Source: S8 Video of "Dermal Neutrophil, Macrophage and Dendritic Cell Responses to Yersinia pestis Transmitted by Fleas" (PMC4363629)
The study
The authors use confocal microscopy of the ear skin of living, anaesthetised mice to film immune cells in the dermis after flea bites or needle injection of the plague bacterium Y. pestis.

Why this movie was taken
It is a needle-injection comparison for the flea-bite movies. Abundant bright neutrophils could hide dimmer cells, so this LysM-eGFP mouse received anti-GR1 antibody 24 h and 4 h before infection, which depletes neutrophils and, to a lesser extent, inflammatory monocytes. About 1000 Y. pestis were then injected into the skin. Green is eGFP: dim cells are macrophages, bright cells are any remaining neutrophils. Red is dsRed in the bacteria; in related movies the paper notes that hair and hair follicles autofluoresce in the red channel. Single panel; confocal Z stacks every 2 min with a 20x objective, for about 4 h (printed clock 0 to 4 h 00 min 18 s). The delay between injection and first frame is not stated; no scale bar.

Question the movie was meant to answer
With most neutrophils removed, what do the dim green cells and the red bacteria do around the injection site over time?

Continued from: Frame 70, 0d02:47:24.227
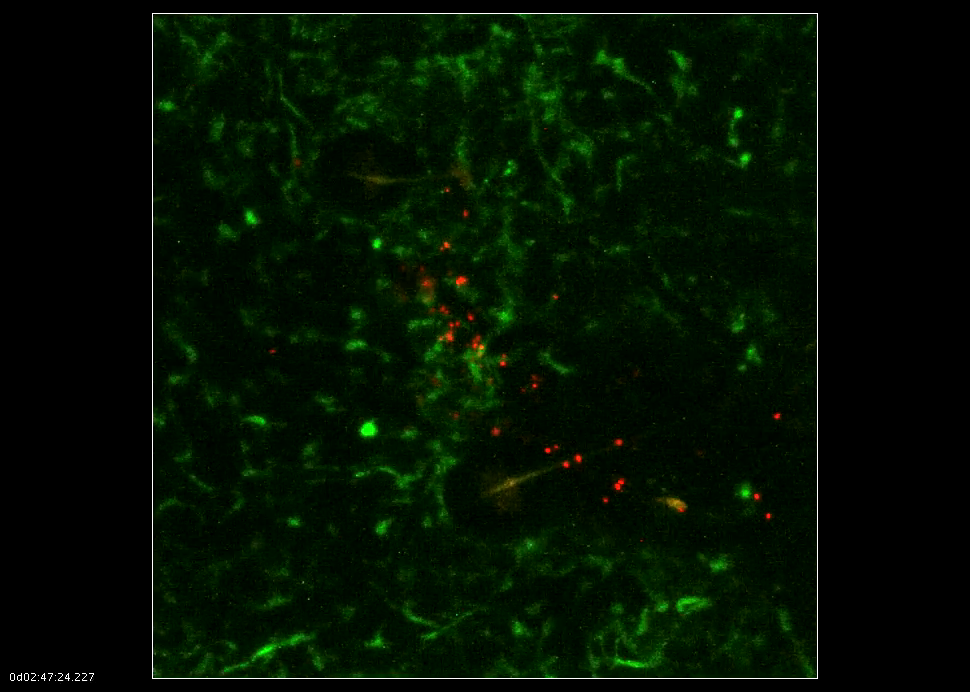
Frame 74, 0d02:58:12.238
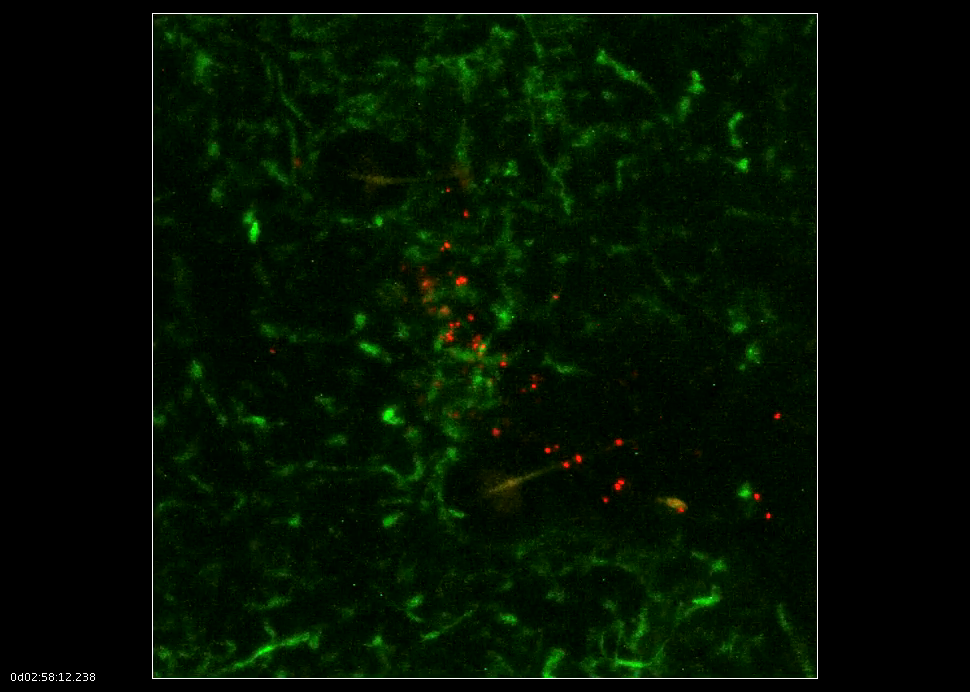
The phagocytes beside *Y. pestis* keep crawling, and two now close on the cluster. The very bright cell, probably a residual neutrophil or monocyte, follows the bend in its path for about one body length toward the lower bacteria. It stretches along its route, slows over the last five minutes and becomes compact and lobed, as an amoeboid cell might when pausing to probe for direction. A dimmer cell above it elongates and creeps about half a body length the same way. Both stop short of the bacteria, but their continued approach adds to the case for attraction.

The cell that ran along the cluster's flank covers about one more body length toward the upper follicle within three minutes, then holds still and dims, bypassing the bacteria. Farther out, the bright cell and its dimmer neighbour come together and part again as the bright one moves away from that follicle, fitting two cells passing.

Within the cluster, eGFP signal reshapes into a streak across the lower bacteria, by process extension or a depth change. The bacteria stay in place, with no clear uptake or clearance.

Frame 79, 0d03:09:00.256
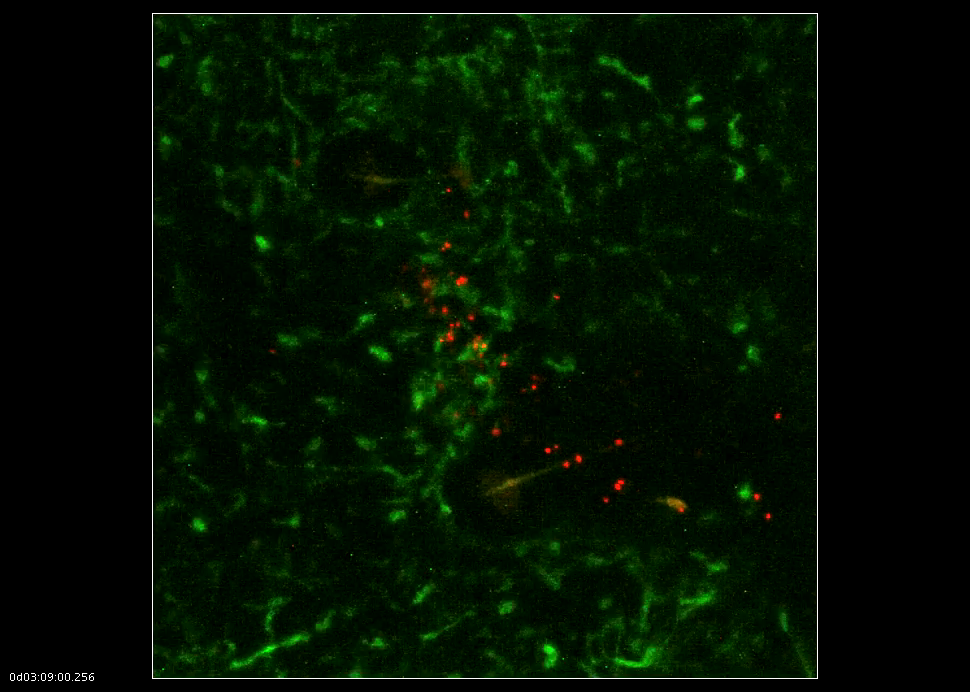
The phagocytes flanking *Y. pestis* keep a common inward direction, which strengthens the case for attraction. The very bright cell, probably a residual neutrophil or monocyte, resumes crawling after its pause and covers one to two body lengths. By about 186 minutes it reaches the edge of the eGFP-positive area around the lower bacteria, then dims and spreads, as if flattening or squeezing among cells there, though sinking deeper would look similar. Three dimmer cells creep half to one and a half body lengths roughly the same way while the bacteria hold still, so this is not tissue drift. One passes the isolated bacterium without stopping, so any cue probably comes from the wider injection site rather than single bacteria.

Beyond this flank, the bright cell near the upper follicle advances less than one body length, and other compact cells appear near the margins, through arrival or a depth change. No bacteria are visibly carried off or cleared.

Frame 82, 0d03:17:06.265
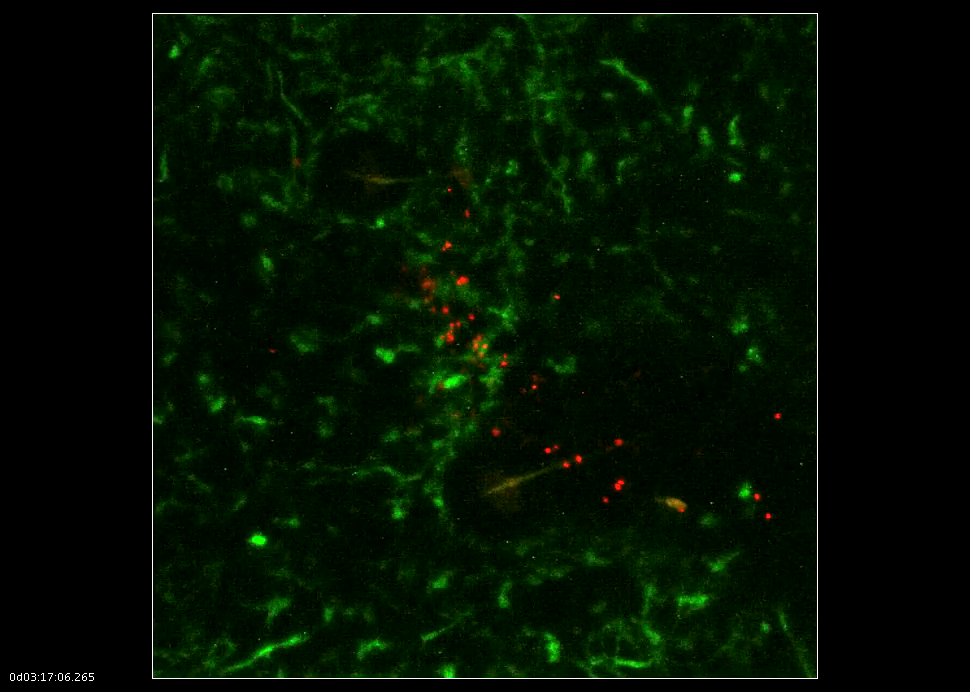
The very bright cell, probably a residual neutrophil or monocyte, now appears to enter the lower part of the *Y. pestis* cluster, the clearest close encounter so far. It regains brightness and compacts by about 194 minutes, then stretches inward, covering one to one and a half body lengths in all, so its earlier dimming was temporary rather than lasting spreading. A faint bacterium ahead of it is overlapped and then left at its trailing edge, in place, so the cell probably passed over or touched it without engulfing it. In this crowded patch, a neighbour brightening at the same time remains possible.

The compact cell on the same flank barely advances but extends a thin process toward the bacteria, as a probing cell might. Farther out, another cell brightens sharply and crawls about three body lengths in eight minutes, neutrophil-like in speed, but passes below the cluster rather than heading into it. Entry therefore looks like an individual event, not a swarm, and bacterial clearance remains undetectable.

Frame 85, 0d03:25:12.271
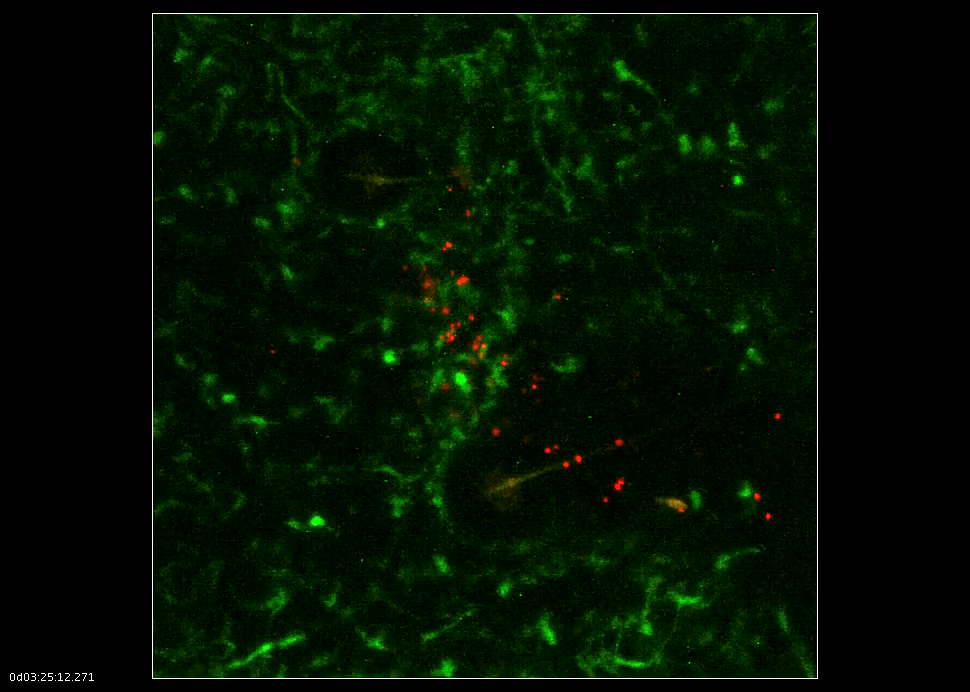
The very bright cell that entered the lower *Y. pestis* cluster, probably a residual neutrophil or monocyte, now stops there. Within about three minutes it draws in and rounds up, then holds its place. Phagocytes elsewhere often stop where they meet a target or damage, so this fits local engagement, though no bacterium is visibly engulfed and the faint one beside it stays in place. The compact cell on the same flank also rounds up and stays put. Its thin process is no longer joined to it, so it retracted or was a dim neighbour.

The fast cell farther out remains neutrophil-like, crawling about three body lengths toward the lower follicle. It crosses a dim, stationary cell, probably a macrophage, and slows afterwards. Beyond that follicle, a dim eGFP cell appears to move about one body length to an autofluorescent body with a bacterium at its edge, although a new cell entering focus is possible. The bacterial layout is unchanged, so arrest brings no visible clearance.

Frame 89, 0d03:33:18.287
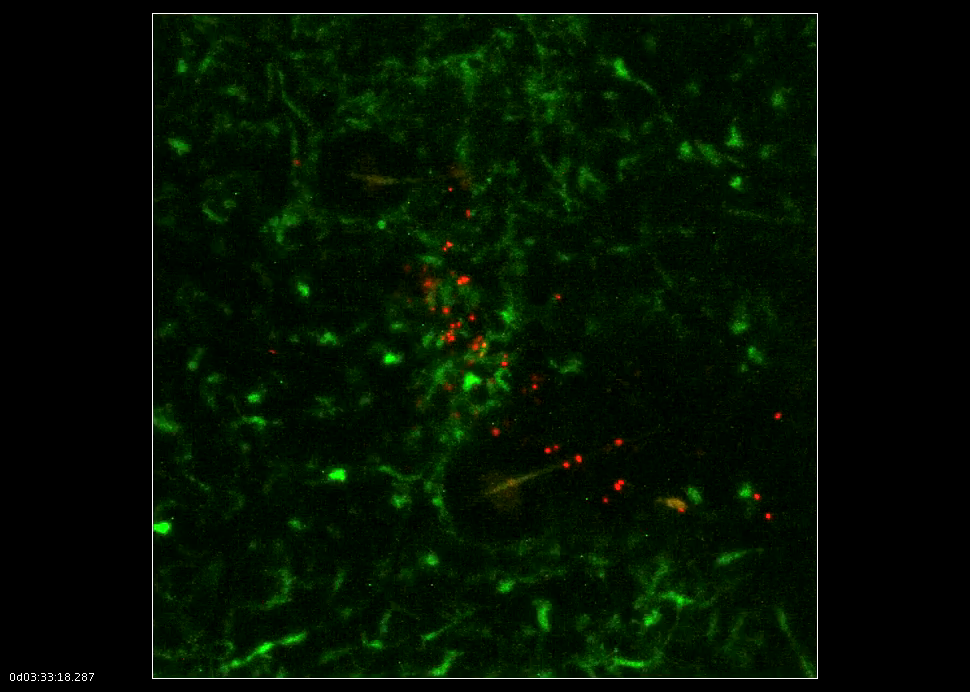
Several phagocytes flanking *Y. pestis* now crawl inward together, adding support for weak attraction. The bright cell that crossed the stationary dim one lingers for about three minutes, then turns from its path toward the lower follicle. It covers two to three body lengths on a course more toward the lower bacteria, leaving the dim cell behind. A smaller cell below the isolated bacterium advances steadily by nearly two body lengths, and another above it comes one to two closer while compacting and brightening. Neighbours and bacteria hold still, so this is not tissue drift.

A very bright cell, probably another residual neutrophil or monocyte, appears at the field's edge in the last three minutes.

Within the lower cluster, the cell I described as stopped creeps about half a body length deeper and becomes lobed, so it had slowed rather than fully arrested, and is probably still probing. The compact cell on that flank barely moves. The bacteria keep their places, with no clear uptake or clearance.

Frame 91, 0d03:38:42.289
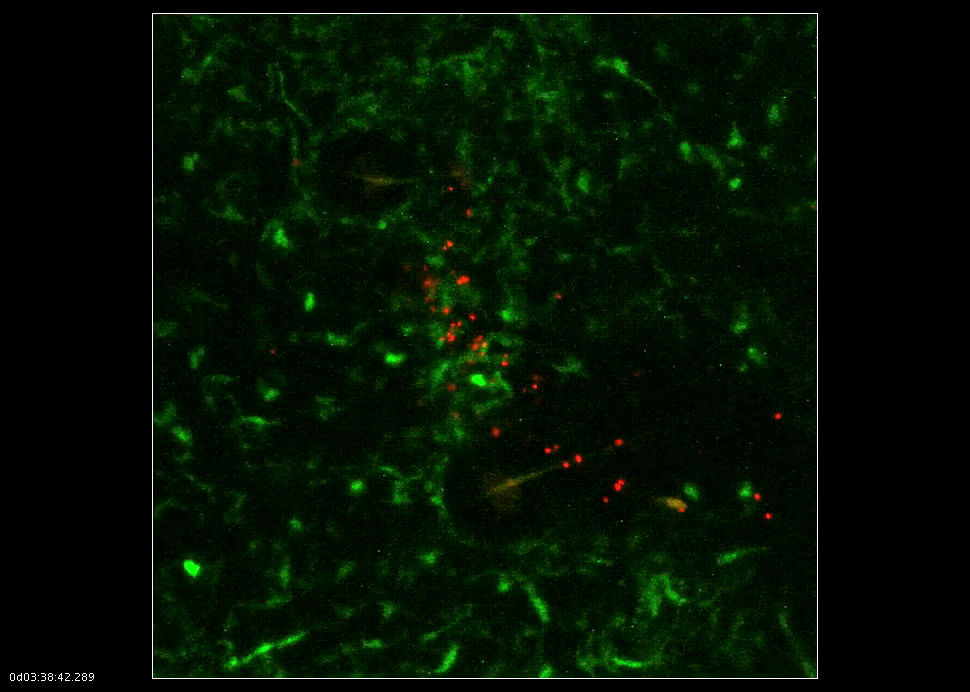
The mobile phagocytes keep crawling, but their paths diverge again, so the shared inward movement in my last note counts for less. The very bright cell that had just appeared at the field's edge, probably a residual neutrophil or monocyte, covers about three body lengths in under six minutes, a neutrophil-like pace. It heads deeper into the field but mostly past the bacteria, ending scarcely nearer to them. The bright cell that had turned toward the lower bacteria veers back toward the lower follicle for about a body length, then rounds up, dims and nearly stops, so that turn was brief. Pausing to reorient or sinking in depth would both fit.

Some weak inward motion persists: the small cell below the isolated bacterium advances about one body length while spreading and dimming, and the one above elongates and creeps less than a body length.

Inside the lower *Y. pestis* cluster, the very bright cell shifts about half a body length farther in and compacts, consistent with continued probing. The surrounding bacteria stay put, with no visible uptake.

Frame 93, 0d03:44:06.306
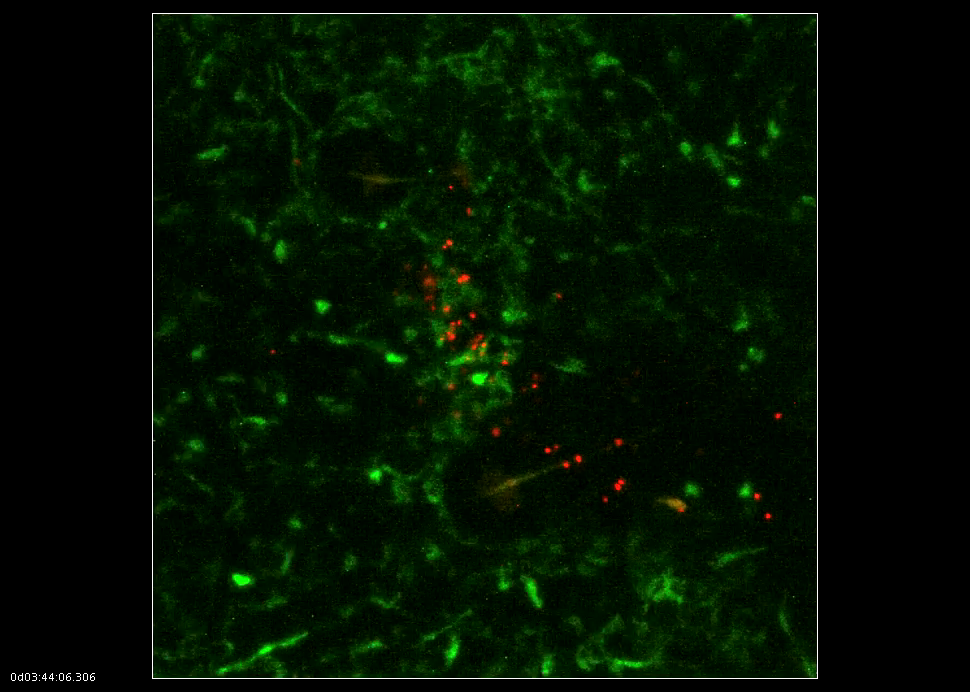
The mobile phagocytes keep patrolling at their own pace, and the lower *Y. pestis* cluster still draws no crowd. The very bright cell from the field's edge, probably a residual neutrophil or monocyte, speeds up from about one body length in the first half of the interval to nearly two in the second. It heads toward tissue below the lower follicle, so it gets somewhat nearer the bacteria without aiming at them.

The cell that had rounded up and dimmed resumes crawling for most of a body length. It brightens, then slows as it meets the tip of a dim, branched cell beside that follicle, so it had paused rather than stopped for good.

The cell below the isolated bacterium becomes part of a long streak reaching the compact cell on the cluster's flank. Process extension is plausible, as is a third cell entering focus.

Inside the cluster, the very bright cell now holds its place, while a dimmer eGFP streak forms beside it and reaches nearby bacteria. This fits probing or attachment, but the bacteria stay put and visible, so uptake remains unproven.

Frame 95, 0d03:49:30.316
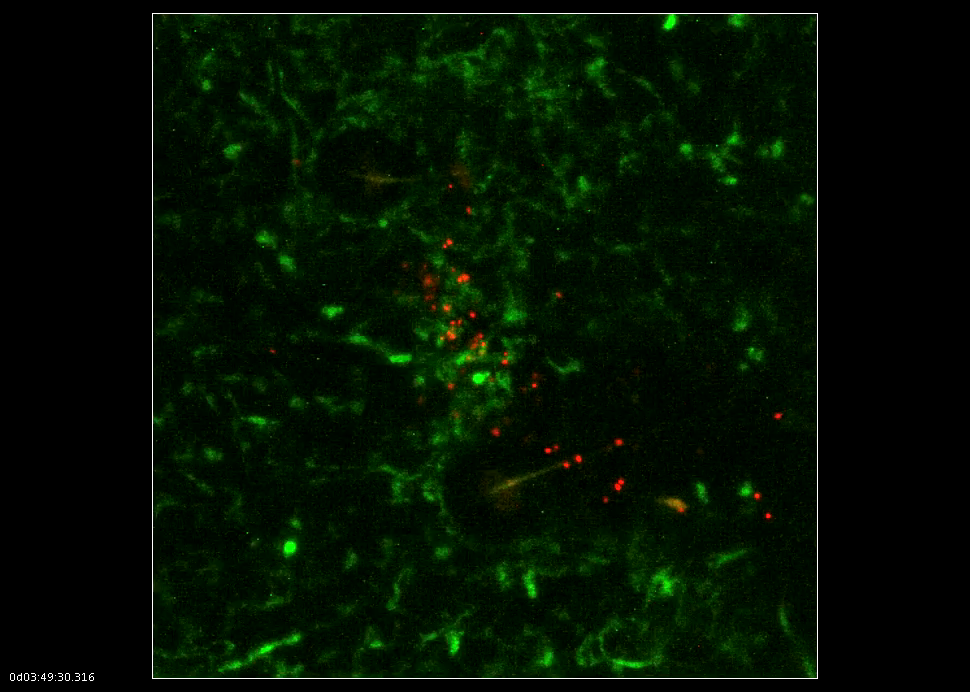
Several phagocytes flanking *Y. pestis* crawl inward together again, reviving the case for weak attraction. The very bright cell in the tissue below, probably a residual neutrophil or monocyte, covers about one body length, then nearly two as it speeds up and rounds. Its course now bends toward the lower follicle and the bacteria beyond. On the flank nearer the upper follicle, at least three dimmer cells advance half to one body length, while the isolated bacterium and a nearby elongated cell stay put.

The long streak shortens as its rear body moves toward the compact cell, which favours a separate crawling cell over process extension. The bright cell at the branched cell's tip disappears from there; a dimmer, rounded body appears beyond it, nearer the bacteria, so it may have crossed at another depth.

A new bright cell enters at the upper margin. Inside the cluster, the very bright cell and its neighbouring streak hold position beside still-visible bacteria, with no clear uptake.

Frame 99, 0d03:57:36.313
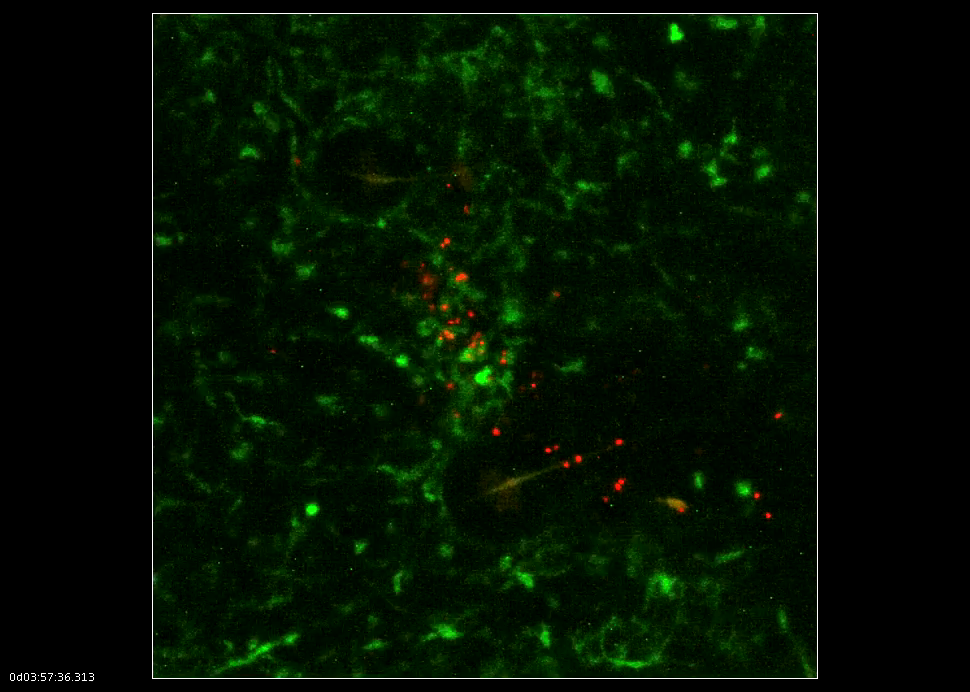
The phagocytes flanking *Y. pestis* keep creeping inward: four or five dimmer cells on the side nearer the upper follicle advance half to one body length, while the isolated bacterium stays put. Their shared direction strengthens the case for attraction, without showing the cue. The very bright cell below, probably a residual neutrophil or monocyte, takes a looser route: it covers about four body lengths along a curve, first toward the lower follicle, then turning slightly away from it. Even so, every step leaves it nearer the main cluster, by about two body lengths in all, which fits wandering with an inward bias. The newcomer at the upper margin crawls about one body length inward.

In the lower cluster, the very bright cell broadens and becomes lobed, and the streak beside it gathers into a compact patch overlapping several bacteria. This suggests firmer contact and perhaps uptake, though overlap in depth remains possible.

Near 232 minutes the depth shifts slightly, and two outlying bacteria that had faded over previous hours, one beside each follicle, brighten again. Their fading was therefore mostly depth, not killing, whereas the bacterium lost early beyond the lower follicle does not return. After nearly four hours no swarm has formed and the bacterial layout shows no obvious clearance or growth, although persistent dsRed cannot tell living bacteria from engulfed or recently killed ones.

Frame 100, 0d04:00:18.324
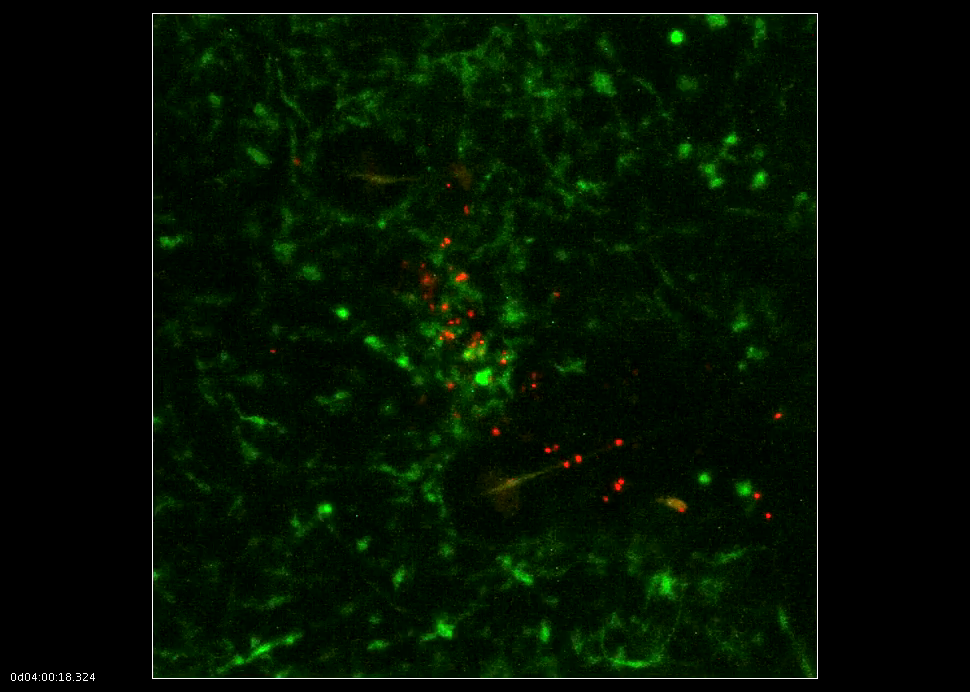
Over these last three minutes the phagocytes keep moving locally, and the few cells at *Y. pestis* stay engaged. The very bright cell in the tissue below, probably a residual neutrophil or monocyte, turns again: it crawls a little over half a body length back toward the lower follicle while dimming and becoming less round. The turn still brings it slightly nearer the cluster, so it fits a winding approach as well as free searching.

On the flank, the dimmer cells nearest the cluster mostly round up or stretch and advance only a fraction of a body length, as expected in so short an interval. The newcomer at the upper margin rounds up and barely moves.

Inside the lower cluster, the very bright cell pulls in its lobes and holds its place. The eGFP patch beside it still overlaps the same bacteria, which makes lasting attachment or uptake somewhat more plausible, though depth overlap remains possible. With neutrophils depleted, the movie ends with a modest gathering around the lower bacteria, no swarm and no visible clearance or spread of the bacteria.

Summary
Dermal phagocytes combine stationary surveillance with slow crawling, while neutrophils normally supply fast, mass recruitment. With neutrophils depleted, most dim eGFP cells, probably macrophages, held their places and reshaped for the first hour, and the few that moved showed no common direction. From about 1 h 15 min, individual cells touched outlying *Y. pestis*; the cell at the isolated bacterium left it behind by 2 h 18 min. From about 1 h 40 min a dim cell crawled steadily to the cluster's edge, arriving near 2 h 07 min, and a second followed almost the same line. A very bright cell, probably a residual neutrophil or monocyte, appeared near 2 h 05 min, closed on the lower cluster along a gently bending path, entered near 3 h 15 min and stayed. Another bright cell crept from the upper follicle most of the way to the cluster by the end.

Comparing the whole movie changes my emphasis: the phagocytes converge. Measured across moving cells within reach of the cluster, travel was unbiased in the first 80 minutes but mostly inward after 2 h, from several sides, despite individual detours. eGFP among the lower bacteria began rising near 2 h 30 min and ended about 1.6 times its starting level, so a modest gathering formed, though no swarm. The non-motile bacteria mostly kept their layout, without obvious growth or dispersal.

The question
The movie answers this largely. Most dim cells stay local, while a minority converge on the bacteria late. About three in ten lower-cluster bacteria lay within eGFP signal until 2 h 18 min, and about half from 2 h 47 min. The cue is not shown: in the study's uninfected flea-bite movie a small bright cluster also forms at the bite, so injury alone can attract cells, and needle damage may do so here. In the study's undepleted movie with many flea-transmitted bacteria, a dense swarm had formed by about 1 h 15 min; its absence here fits depletion, but dose and route differ. Lasting overlap in the lower cluster (3 h 57 min to 4 h) suggests attachment or uptake, but cannot prove either or show killing. eGFP brightness alone also cannot separate macrophages from monocytes.

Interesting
1. Uneven gathering. eGFP cells accumulate in the main cluster, while most bacteria beyond the lower follicle stay unattended; one has an eGFP cell beside it from about 1 h 18 min to the end without being moved. Local bacterial density, injury or tissue access might explain this. I am fairly sure of the pattern, not the cause. Test: track cells after injecting bacteria, beads or saline, with collagen and vessels labelled.

2. A vanishing bacterium. One of three outlying bacteria beyond the lower follicle, lying against a dim eGFP cell, shrinks and disappears between about 27 and 35 minutes while its neighbours stay bright. This is some 40 minutes before the brighter eGFP cell arrives nearby, so that cell is not the cause. It does not return when a late depth shift revives other faded bacteria. Degradation by the adjacent dim cell is plausible, but sinking is not excluded. Low to moderate confidence. Test: inspect full Z stacks and use a bacterial viability reporter.

3. Late compact cells. More rounded eGFP cells occupy the tissue beyond the upper follicle at 4 h than at 0 h, roughly twice as many. They could be monocytes or neutrophils arriving despite depletion, or cells entering focus. Moderate confidence in the increase. Test: add Ly6G, CCR2 and vessel labels.

